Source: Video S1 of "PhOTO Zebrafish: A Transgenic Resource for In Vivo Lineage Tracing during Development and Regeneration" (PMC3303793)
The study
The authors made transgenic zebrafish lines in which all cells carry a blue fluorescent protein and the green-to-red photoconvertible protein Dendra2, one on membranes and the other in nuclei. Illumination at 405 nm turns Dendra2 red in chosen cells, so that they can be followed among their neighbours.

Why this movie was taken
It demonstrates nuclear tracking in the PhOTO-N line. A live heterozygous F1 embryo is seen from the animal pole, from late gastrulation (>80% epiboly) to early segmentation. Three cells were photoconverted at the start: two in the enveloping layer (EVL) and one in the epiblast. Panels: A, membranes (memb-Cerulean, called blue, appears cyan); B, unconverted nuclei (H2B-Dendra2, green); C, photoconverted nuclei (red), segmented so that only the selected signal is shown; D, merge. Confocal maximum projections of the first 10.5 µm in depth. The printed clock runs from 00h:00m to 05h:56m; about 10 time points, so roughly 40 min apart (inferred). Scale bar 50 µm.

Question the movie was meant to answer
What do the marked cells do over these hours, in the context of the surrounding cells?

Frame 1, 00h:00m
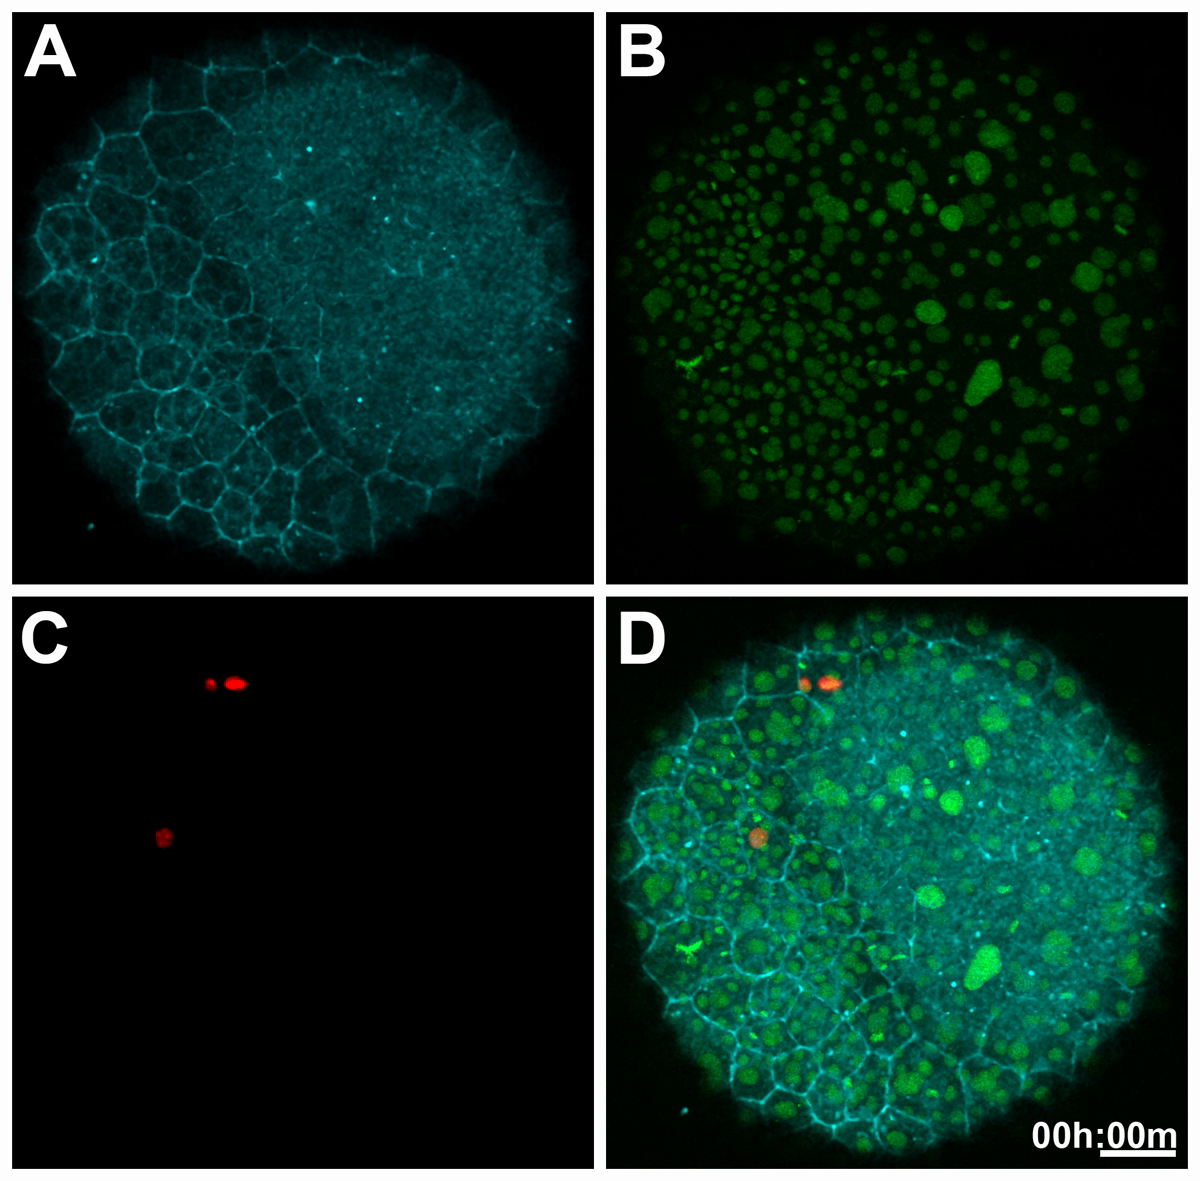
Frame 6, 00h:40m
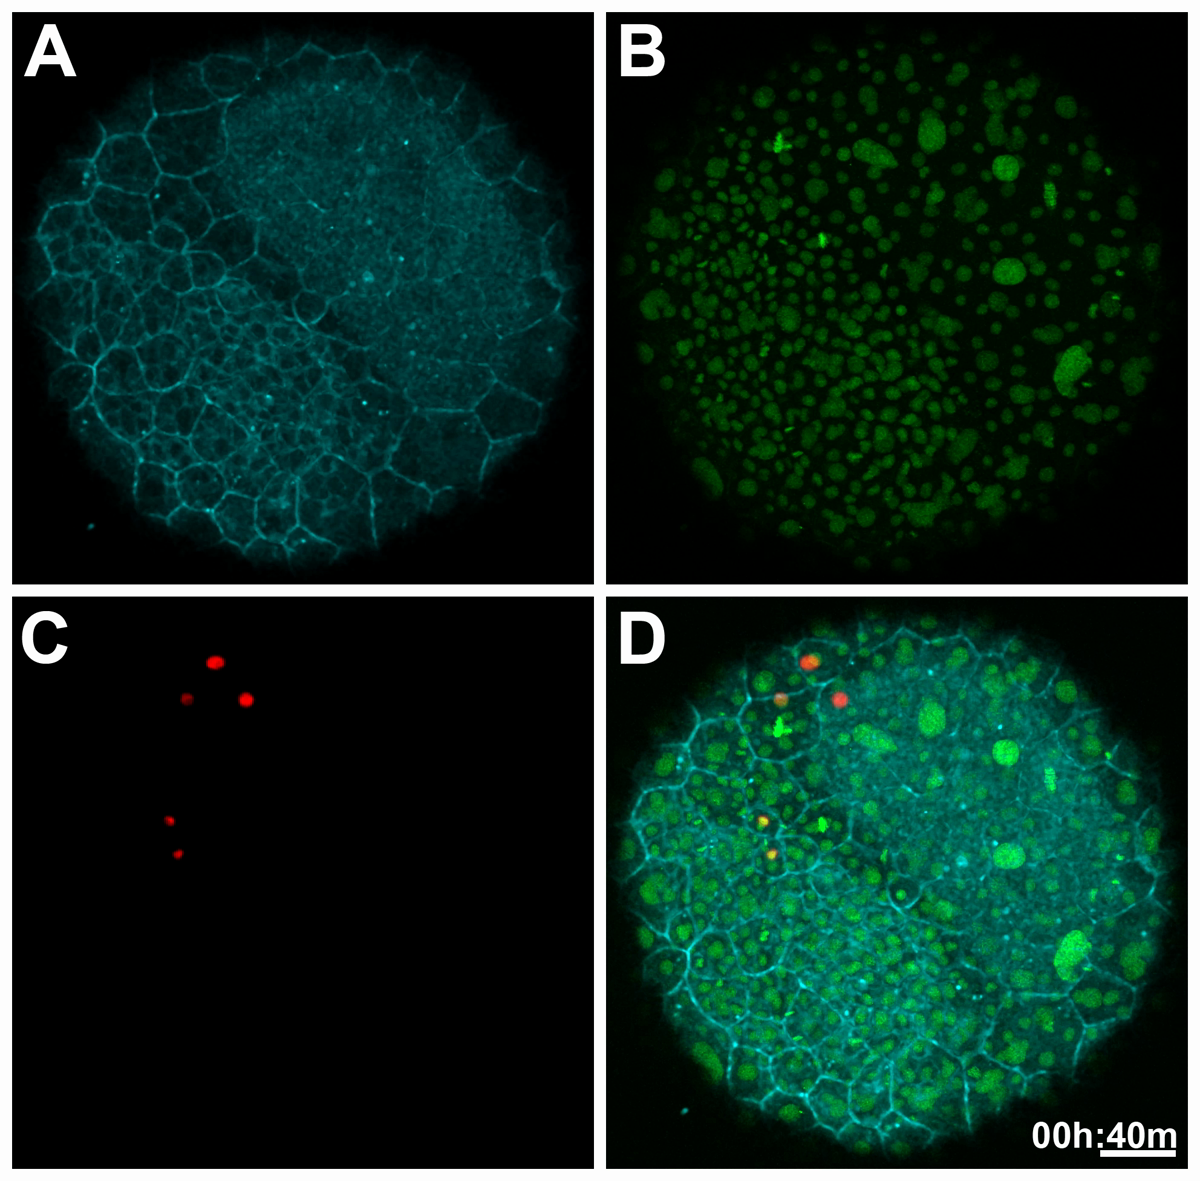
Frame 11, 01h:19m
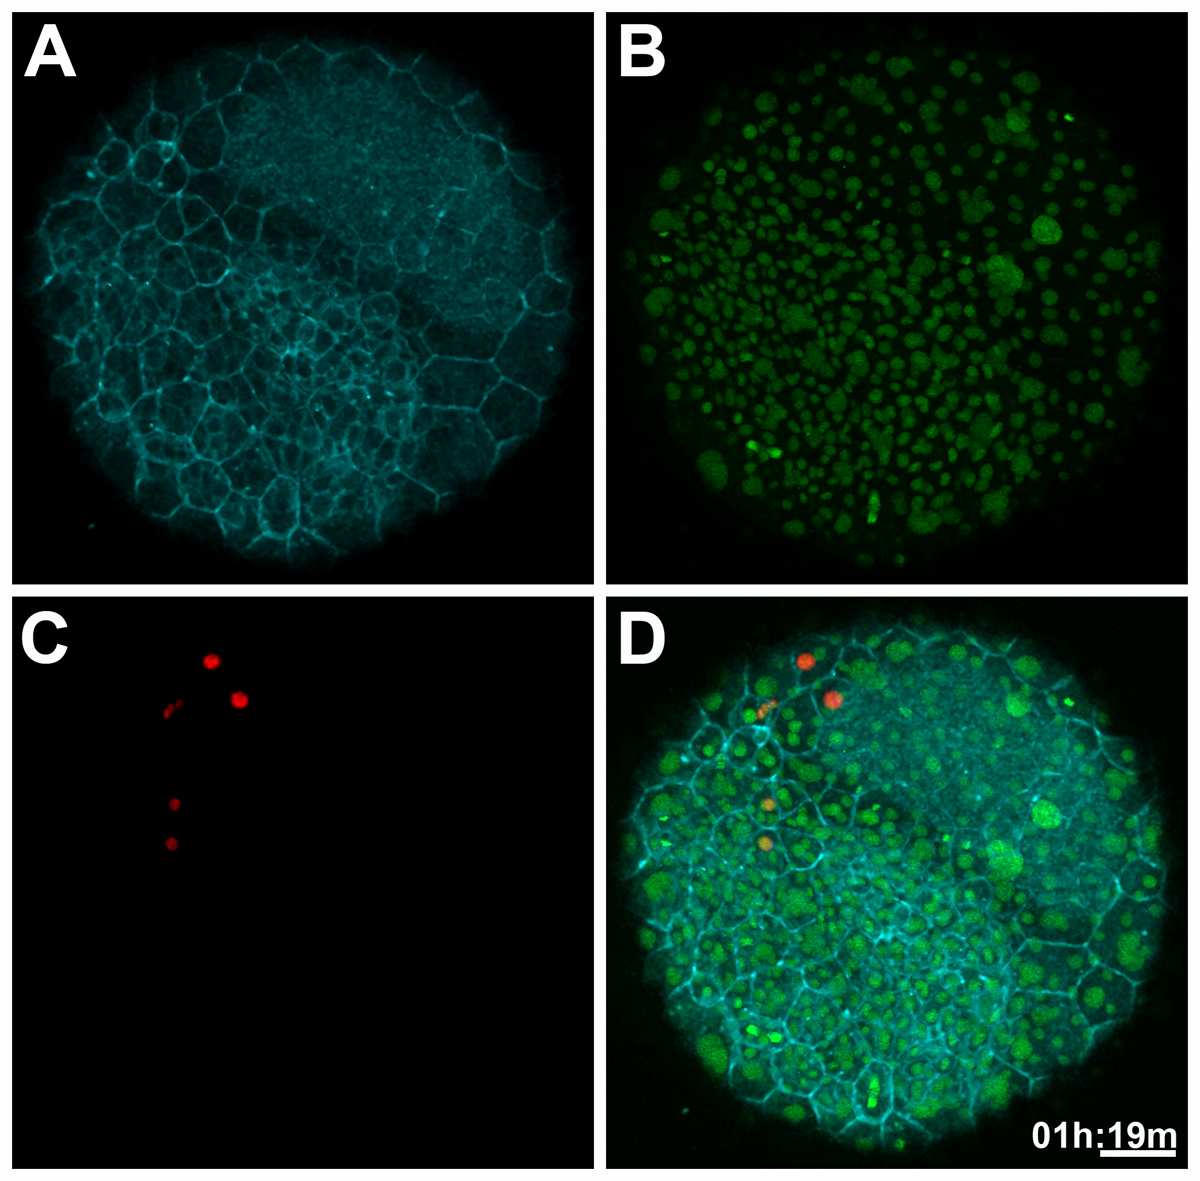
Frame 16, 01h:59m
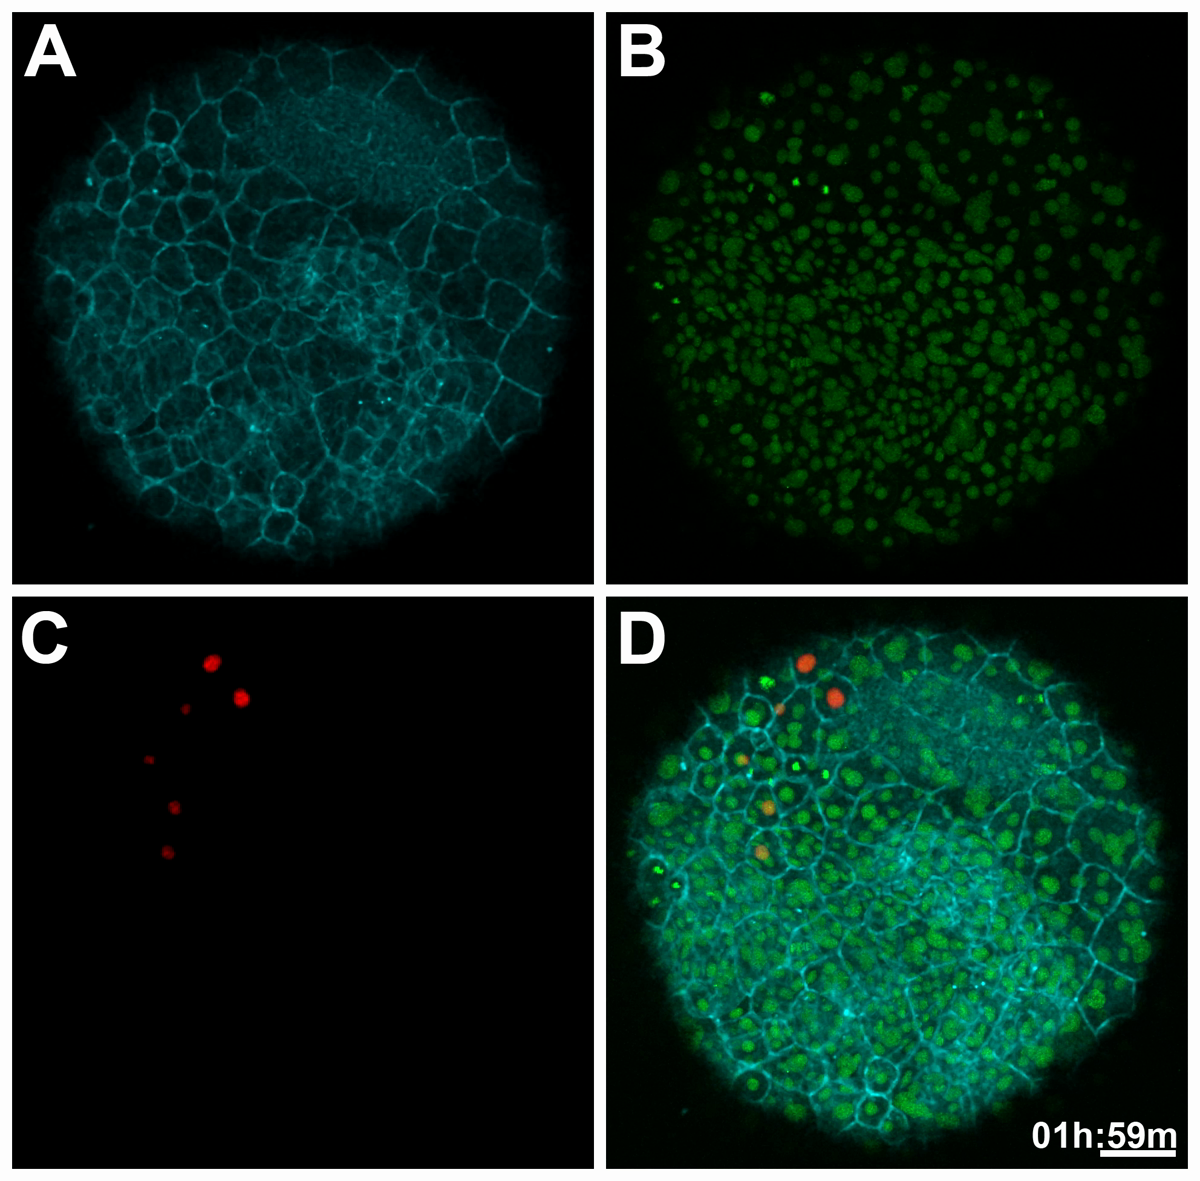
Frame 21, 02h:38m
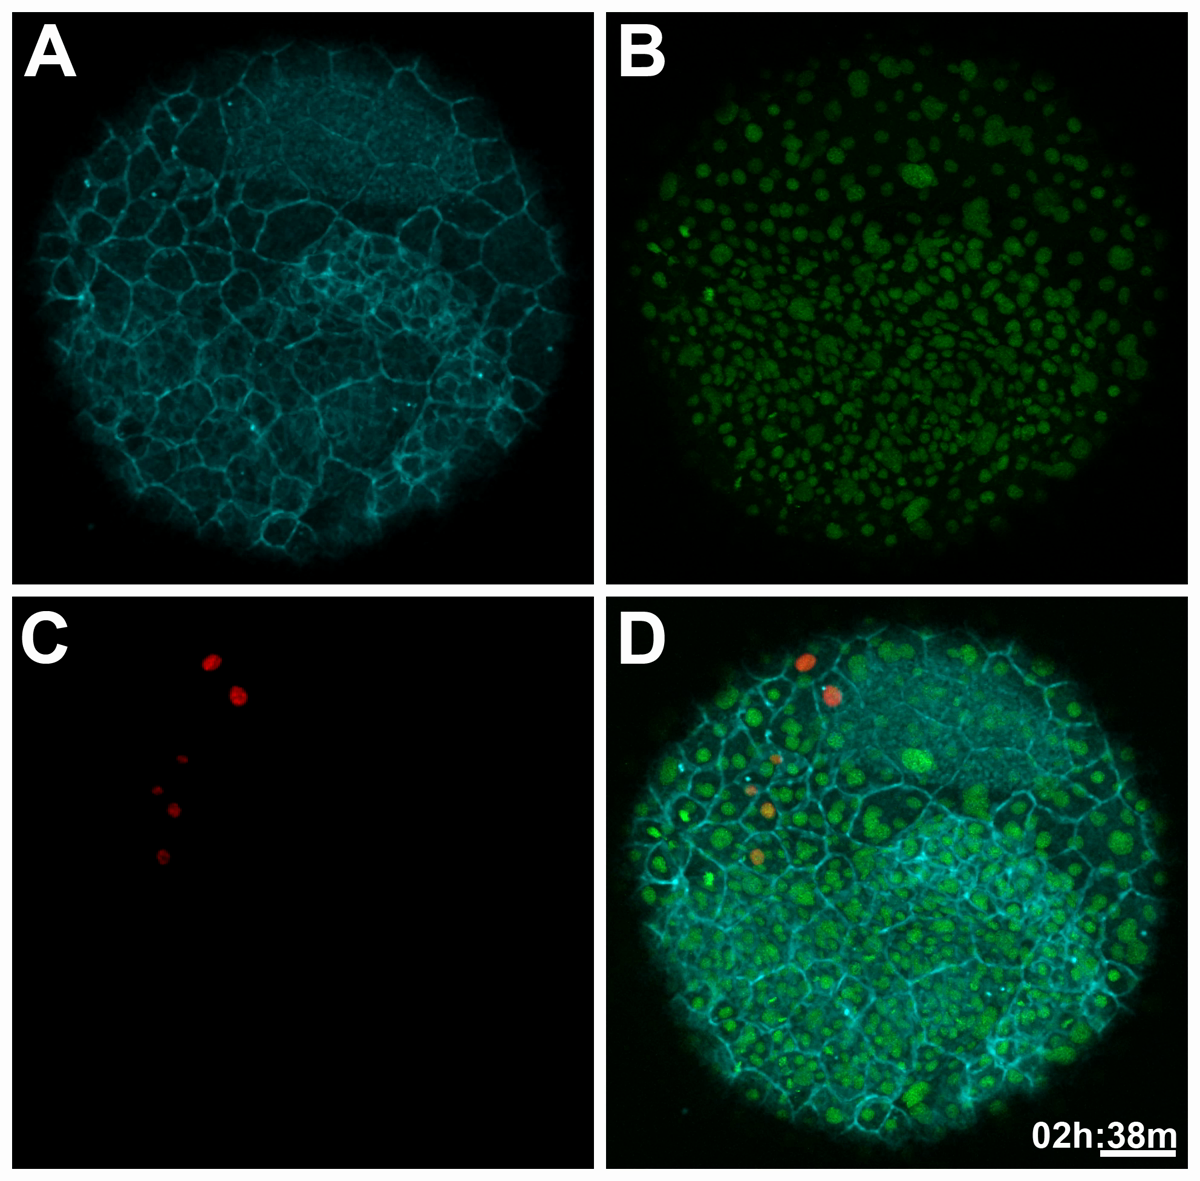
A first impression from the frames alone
Multipolar EVL divisions recur early, outside the granular patch. Frames: a branched chromatin figure at 00h:00m is replaced at 00h:40m by three bordered cells with one nucleus each. A second three-armed figure at 00h:40m, in another large EVL cell, is gone by 01h:19m, with small cells near its site. Inference: more than two-way division may be a repeated feature of large EVL cells in this embryo rather than one accident, possibly lowering ploidy. It could be specific to this embryo, transgene or illumination, and the 40 min gaps leave parentage inferred.

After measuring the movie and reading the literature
Skin cell splits three ways, then partly rejoins
In one zebrafish embryo, two large surface cells showed three-armed chromosome figures: one (1 of 2) was then replaced by three cells, and the other (1 of 2) by three nuclei in two cells whose dividing wall disappeared within about two hours, apparently leaving one cell with three nuclei.

The enveloping layer (EVL) is the flat outer skin of the zebrafish embryo; its cells normally divide in two. The first reader saw two branched chromosome figures in large EVL cells and proposed recurring three-way division, perhaps lowering ploidy. The decisive tests, spindle poles, anaphase, DNA content and unilluminated siblings, cannot be made here: images are projections 40 min apart.

Both figures are real: 2 of about a dozen scorable large mitoses, in one embryo. Both have three skeleton ends, but so do an anaphase and a prometaphase, so shape alone is not proof. What follows matters more.

In the first cell (1 of 2), 40 min later the old outline holds three bordered cells, each with an EVL-sized nucleus. All three pairs are separated by membrane (2.15-3.32 times cytoplasm), although one wall weakens to 1.67 at 01h:19m, and one nucleus is not brighter than interphase. Later borders are hidden.

The second cell was misread. Its nucleus looked unusually large beforehand (18.3 against about 14 µm). At 01h:19m most of its outline holds two cells, one with a single bright nucleus, one with a touching pair lacking a wall between them; other small cells nearby fit two-way divisions of neighbours. The wall between single and pair is 3.10, then 3.85, then gapped at 1.92, then 1.42-1.44 from 03h:18m to 04h:37m. The same measurement on the daughters of both marked EVL cells, which divided two ways, stays at 1.99-3.01 throughout (2 of 2). What remains is apparently one trinucleate cell in the parent's outline.

I favour tripolar mitosis with variable cytokinesis (about 70% for both). Against it, the touching pair together carries about as much projected H2B as the single nucleus (13.9k, 11.6k), as a two-way division with one lobed nucleus would give, and the two cells do not fill the old outline. Lowered ploidy is unsupported. Cause is untested; the photoconverted EVL cells themselves divided normally, and one other embryo showed no clear case with weak sensitivity.

Figure S2 and Video S2 show this embryo without comment on it. The nearest opened paper, on Rab25, already shows multipolar mitosis, multi-way cleavage, snap-back and torn bridges in mutant EVL. What is left as new is two cells in a nominally non-mutant embryo, later in development, and one apparent slow loss of a formed wall.

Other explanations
1. Two-way division seen tilted or bent, with a lobed or split daughter nucleus in event 2. About 20%. For: single snapshots; pair 13.9k versus single 11.6k projected H2B; the pair touches. Against: three arms with three ends, whereas most two-way plates give two (some anaphase, giant-plate and prometaphase figures also give three or more); three separate cells follow in event 1.

2. Two overlapping mitoses (EVL plus deep cell). About 7%. For: projection. Against: one continuous large figure; three EVL-sized nuclei afterwards in event 1.

3. In event 2, non-sister cell fusion rather than furrow/bridge regression. About 10%. Against: the merged outline matches the original parent's.

4. In event 2, a lower-right small cell (768,175) is the third daughter. About 15%. For: it lies partly inside the old outline, and the two other cells (about 417 and 1031 µm²) do not fill the parent's 2092 µm². Against: a brightness-matched partner at (783,210).

5. Wall hidden by focus or projection. About 5%. Against: outer borders and both control sister walls stay visible.

6. Cause by 405 nm light, transgene or an embryo-specific defect: not separable. The two photoconverted EVL cells themselves divided two ways and kept their walls (2 of 2), which weakly disfavours direct light damage.

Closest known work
Nearest opened paper: PMC8034978 (eLife 2021, Rab25). Same: EVL, multipolar mitosis, completed cleavage into several small cells (15/21) or snap-back (6/21), late bridges torn open, multinucleate cells. It also counts cytokinesis events and non-sister fusions in wild type, whose plotted values I did not see, so a low wild-type rate may already be on record. Different: multipolar cases described are in Rab25 mutants from dome/30% epiboly; here 2 cells in a transgenic embryo not described as mutant, after 80% epiboly. Left as new: only the occurrence in such an embryo, and 1 apparent loss of a wall that had been visible at two time points.
Abstract only: PMC10958491 (asynthetic fission in larval zebrafish skin), PMC3332010 (EVL spindle position), PMC7843634 (hepatocyte ploidy reduction).

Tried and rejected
Threshold detection of mitoses picked up interphase nuclei and clusters, so the census is by eye and approximate. Arm counting is not specific by itself: a two-way anaphase and a prometaphase also gave three ends, and a giant plate four at one threshold. The bent plate in Video S3 frame 16 is not convincingly three-armed. The T at frame 26 was rejected as a third case. The reader's assignment of nearby small cells to event 2 was rejected after following outlines. Event 1 borders could not be followed after frame 11. Literature search covers titles and abstracts only; Campinho 2013 was not found there.

